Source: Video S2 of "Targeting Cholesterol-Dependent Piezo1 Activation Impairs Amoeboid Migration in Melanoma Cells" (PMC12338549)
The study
The authors screen approved drugs for effects on plasma membrane blebs in human melanoma cells (A375-M2), then study how one of them, Fluvastatin, a statin that targets the cholesterol synthesis enzyme HMGCR, bears on cell behaviour in confined spaces.

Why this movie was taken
It is the drug-treated half of a pair; Video S1 shows a vehicle-treated cell. One Fluvastatin-treated melanoma cell (10 µM in the matching figure) is squeezed to about 3 µm under a PDMS ceiling coated with 1% BSA, so that it cannot adhere (label "2D confined + BSA"). Single greyscale fluorescence channel; the video legend names no marker, but the matching figure uses LifeAct-mEmerald, which marks F-actin. In this assay cells are scored for whether they keep one large, stable bleb (a "leader bleb") and whether they travel. The printed clock runs from 0 to 1110 s over 38 frames, about 30 s apart. No scale bar.

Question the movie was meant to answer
How do the shape, blebs and position of a confined, Fluvastatin-treated cell behave over time?

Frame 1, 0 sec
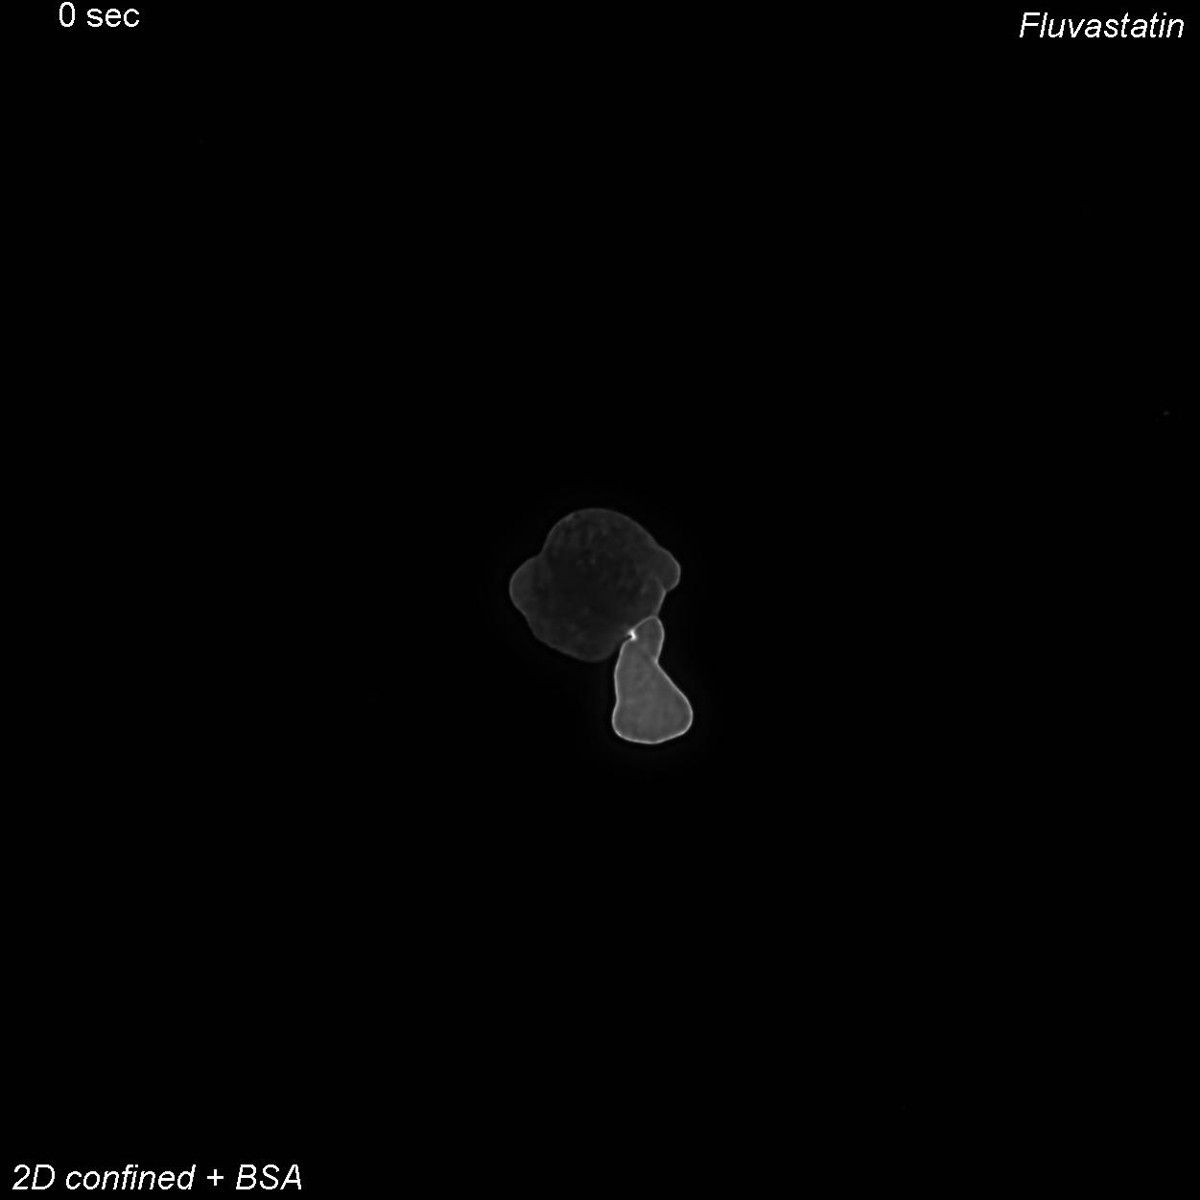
A confined melanoma cell moves by pressure and cortical flow rather than by adhesion. Myosin II contracts the F-actin cortex, and where membrane comes away from cortex, cytoplasm pushes out a bleb. In other work on these cells, squeezing to about 3 µm lets one bleb grow into a persistent leader bleb, whose cortex flows back toward a contractile neck and pulls the body along, with friction replacing adhesion on BSA. Statins block HMGCR, lowering cholesterol and also the isoprenoids that anchor Rho-family GTPases to membranes, so either membrane properties or actomyosin control could change. The test is whether a treated cell can keep a leader bleb and travel.

At the start, the cell appears polarised: a broad, rounded body carries two shallow side blebs, and a large pear-shaped lobe joins it at a narrow junction. If the signal is LifeAct, the lobe has a continuous actin rim, and the intense spot at the junction probably marks dense actin at a neck. Organelles and the nucleus probably exclude probe from the dimmer body. However, the side blebs are also much dimmer than the lobe, so it could instead be a neighbouring cell or pinched-off fragment. One frame cannot show flow, bleb stability or travel.

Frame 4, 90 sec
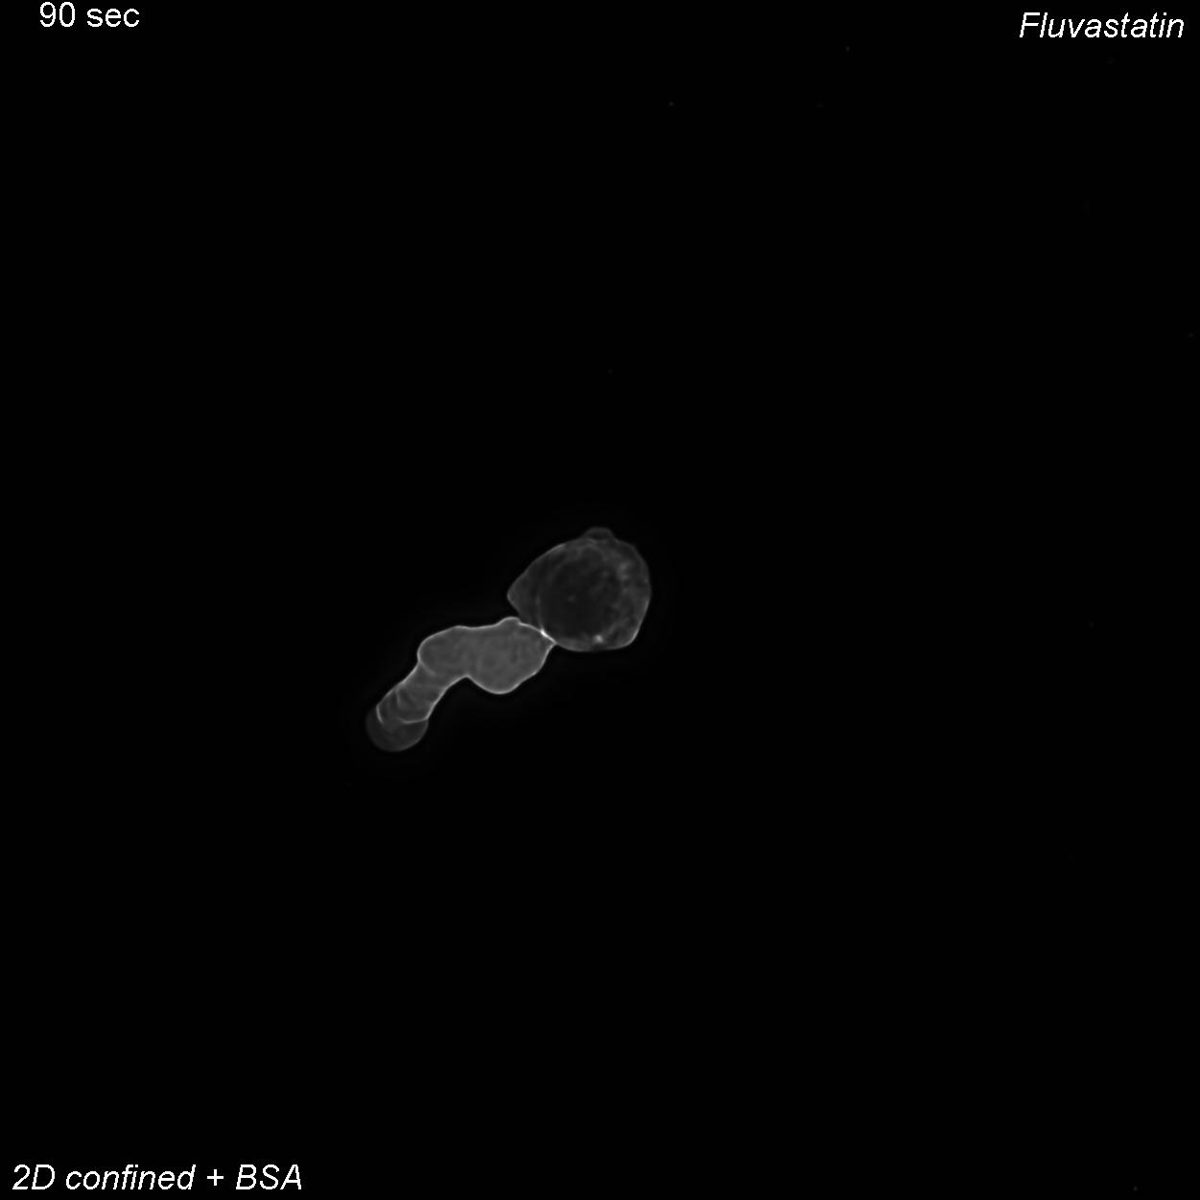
The cell keeps redirecting its pressure-driven outflow instead of holding one leader bleb. The original lobe narrows, then shrinks to a stub by 60 s, while first several rounded blebs and then a broad crescent bulge from the body; by 90 s the stub is gone and a long bleb points another way. This trade of volume makes the lobe very probably part of this cell, not the neighbour or fragment I suggested earlier. Whether the crescent became the new bleb or was replaced by it is lost between 30-s samples.

The new bleb's tip is dim and thinly rimmed, as expected of membrane freshly parted from its cortex, and the arcs behind it are probably actin cortices left by successive detachments, so it likely advances in steps. A bright spot again marks the neck, consistent with contractile actin. Contractility and blebbing therefore persist, yet the body has barely moved. Blaming Fluvastatin for the instability needs the vehicle-treated cell.

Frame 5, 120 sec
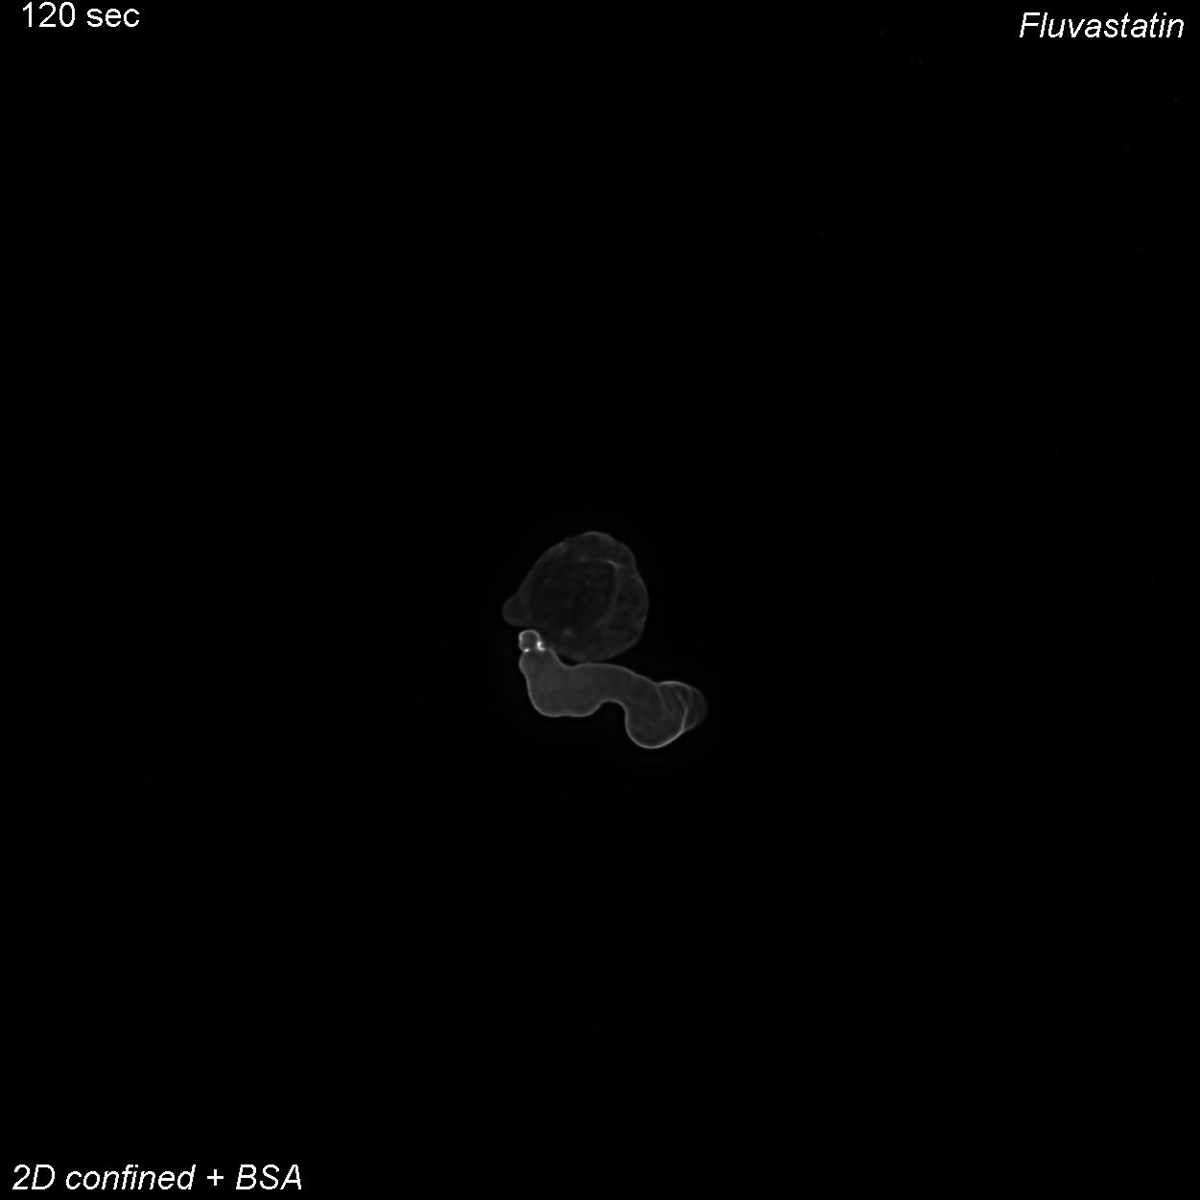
The cell has redirected its outflow again: the arm that led away from the body at 90 s is gone, and a similarly long bleb now bends back beneath the body toward its opposite side. The volume probably drained from the old arm into a new outgrowth from the same bleb, though 30-s sampling cannot exclude the whole bleb swinging about its neck. Its new end again carries stacked actin arcs and a faint cap, which supports stepwise detachment and cortex rebuilding.

A narrow, intensely labelled segment now lies where the bleb approaches the body. It may be an elongated, constricting neck, or a retracted piece of bleb whose cortex has compacted. The body pushes out a faint side bleb nearby, and a broader shallow bulge replaces the small cap at the far edge, so pressure is still finding several weak sites. The body itself stays nearly in place: vigorous blebbing is not yet producing travel, plausibly because its direction keeps changing.

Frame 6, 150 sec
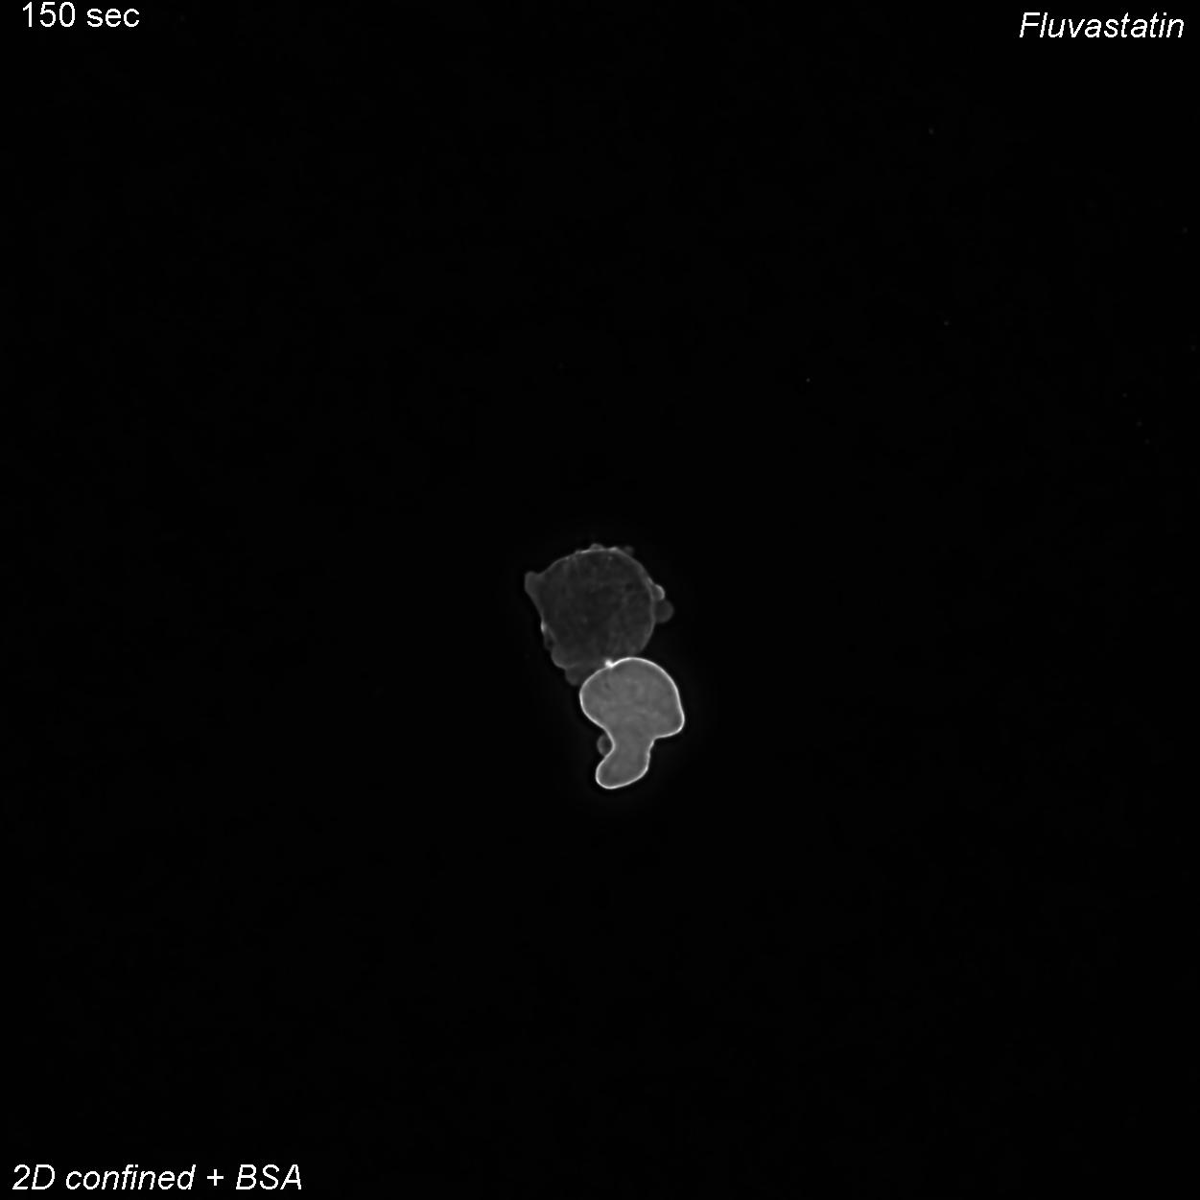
The cell has pulled its outflow in: the long curved bleb is now a compact lobe with a short stalk, and the stacked arcs and dim cap are gone from its tip. An almost unbroken actin rim now surrounds it, so cortex has probably re-formed beneath the detached membrane and halted that advance. Its interior is brighter too, perhaps because actin has built up on its upper and lower faces. One small, dim bud beside the stalk suggests a fresh local detachment.

The body's broad bulges have collapsed, leaving a rounder outline studded with small blebs. Pressure now escapes at many weak sites, so contractility clearly persists. The intense segment has shrunk to a spot at the junction, now farther around the body's edge. The connection may have slid or re-formed there; a constricting neck and resorbed bleb both remain possible. The body has shifted only slightly toward the lobe, partly through its own reshaping, so sustained travel is not yet evident.

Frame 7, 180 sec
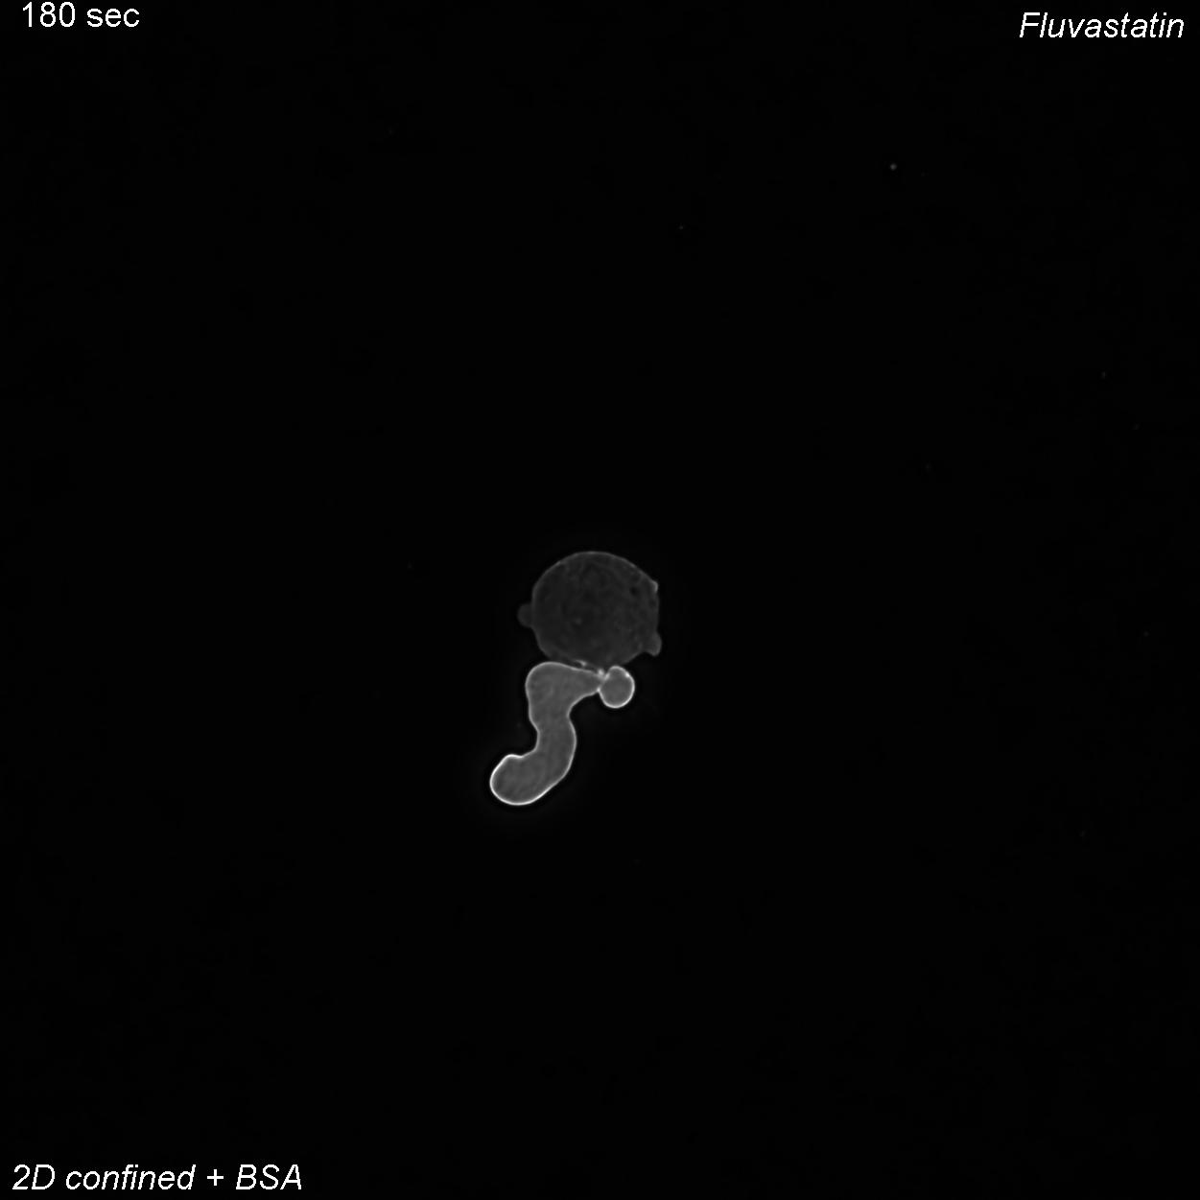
The cell has redistributed its bleb again: the compact lobe has become a long, S-bent bleb on one side of the neck and a small round one on the other. Their combined area is roughly that of the old lobe, so contraction probably squeezed existing cytoplasm into a new shape, with little added from the body. The round bleb lies where the broad lobe was, so it may be a remnant cut off by a tightening constriction, though a fresh bleb from the neck is possible. Intense spots still mark the junction, as expected of dense contractile actin.

An unbroken actin rim surrounds the long bleb and is strongest at its far end, suggesting that cortex has caught up there and the advance has stalled. A leader bleb driven by rearward cortical flow would more likely have a sparse front. The body has resorbed most of its small blebs and rounded up, but has hardly moved, so reshaping still outpaces travel.

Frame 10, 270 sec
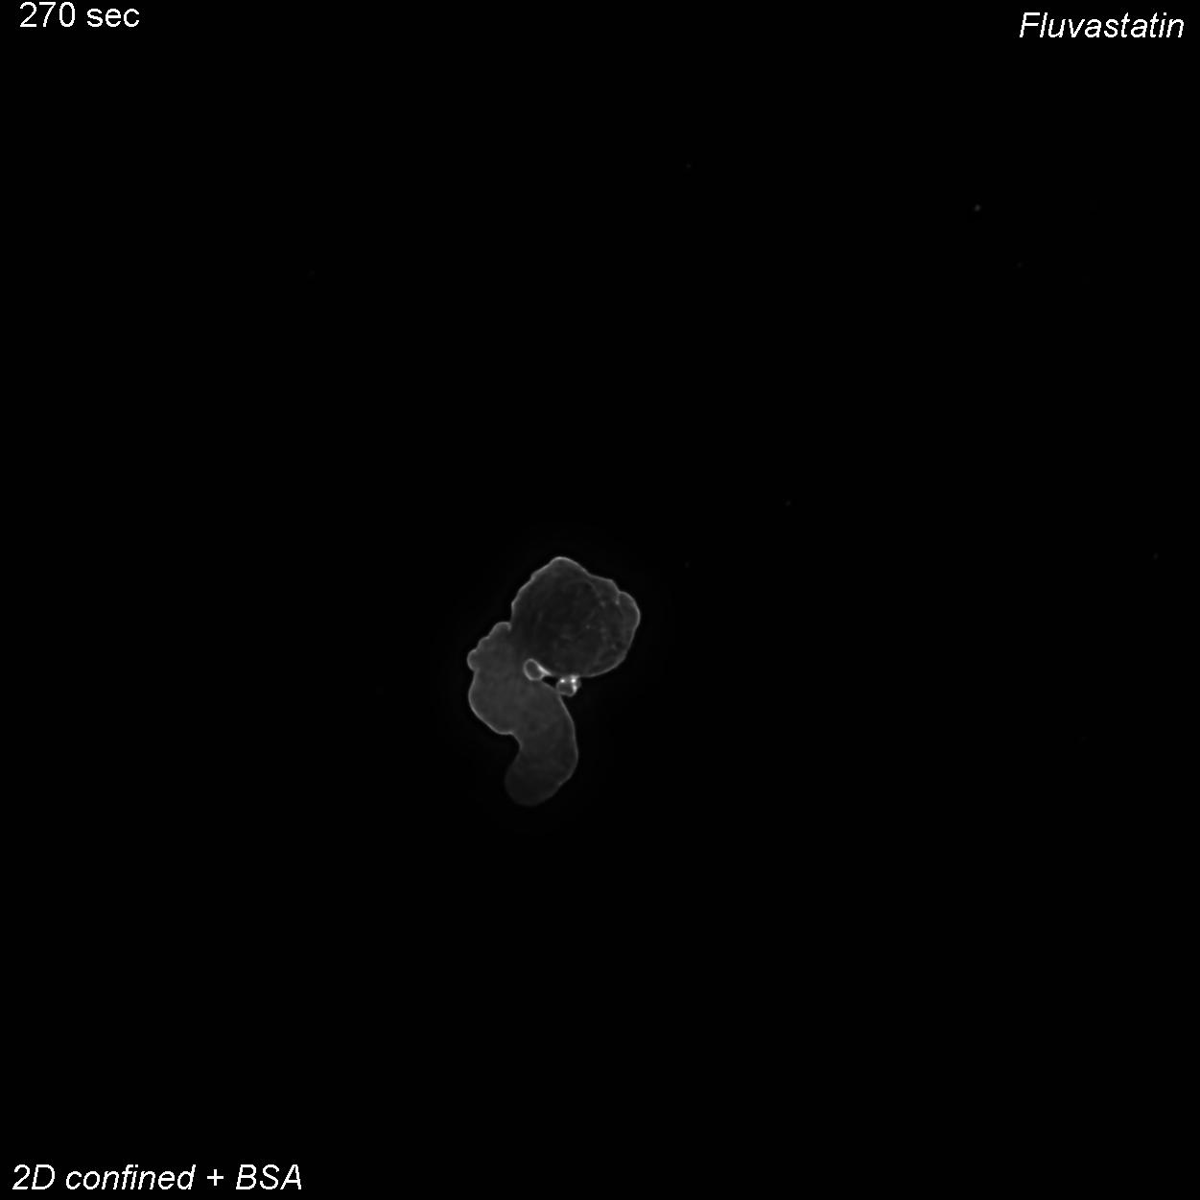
The cell abandons one outgrowth and builds another from a different part of its cortex. The long S-bent bleb is pulled into a pear by 210 s and a smaller sphere by 240 s, brightening as it shrinks behind an unbroken actin rim. That fits an ageing, contracting cortex squeezing cytoplasm back through the neck. Meanwhile, the body's flank inflates a dim bleb containing an actin arc, probably a cortex left behind by renewed detachment.

By 270 s the sphere is gone, leaving small, intense knots at the old neck that are probably its compacted remains. A broad, dim bleb now opens from that flank and curves through the vacated space, its tip almost rimless, as in a fresh detachment. Its area roughly matches the sphere plus the flank blebs, so volume was probably rerouted, although the sphere fusing with the flank bleb remains possible. The body has shifted only slightly, so repeated bleb replacement still yields little travel.

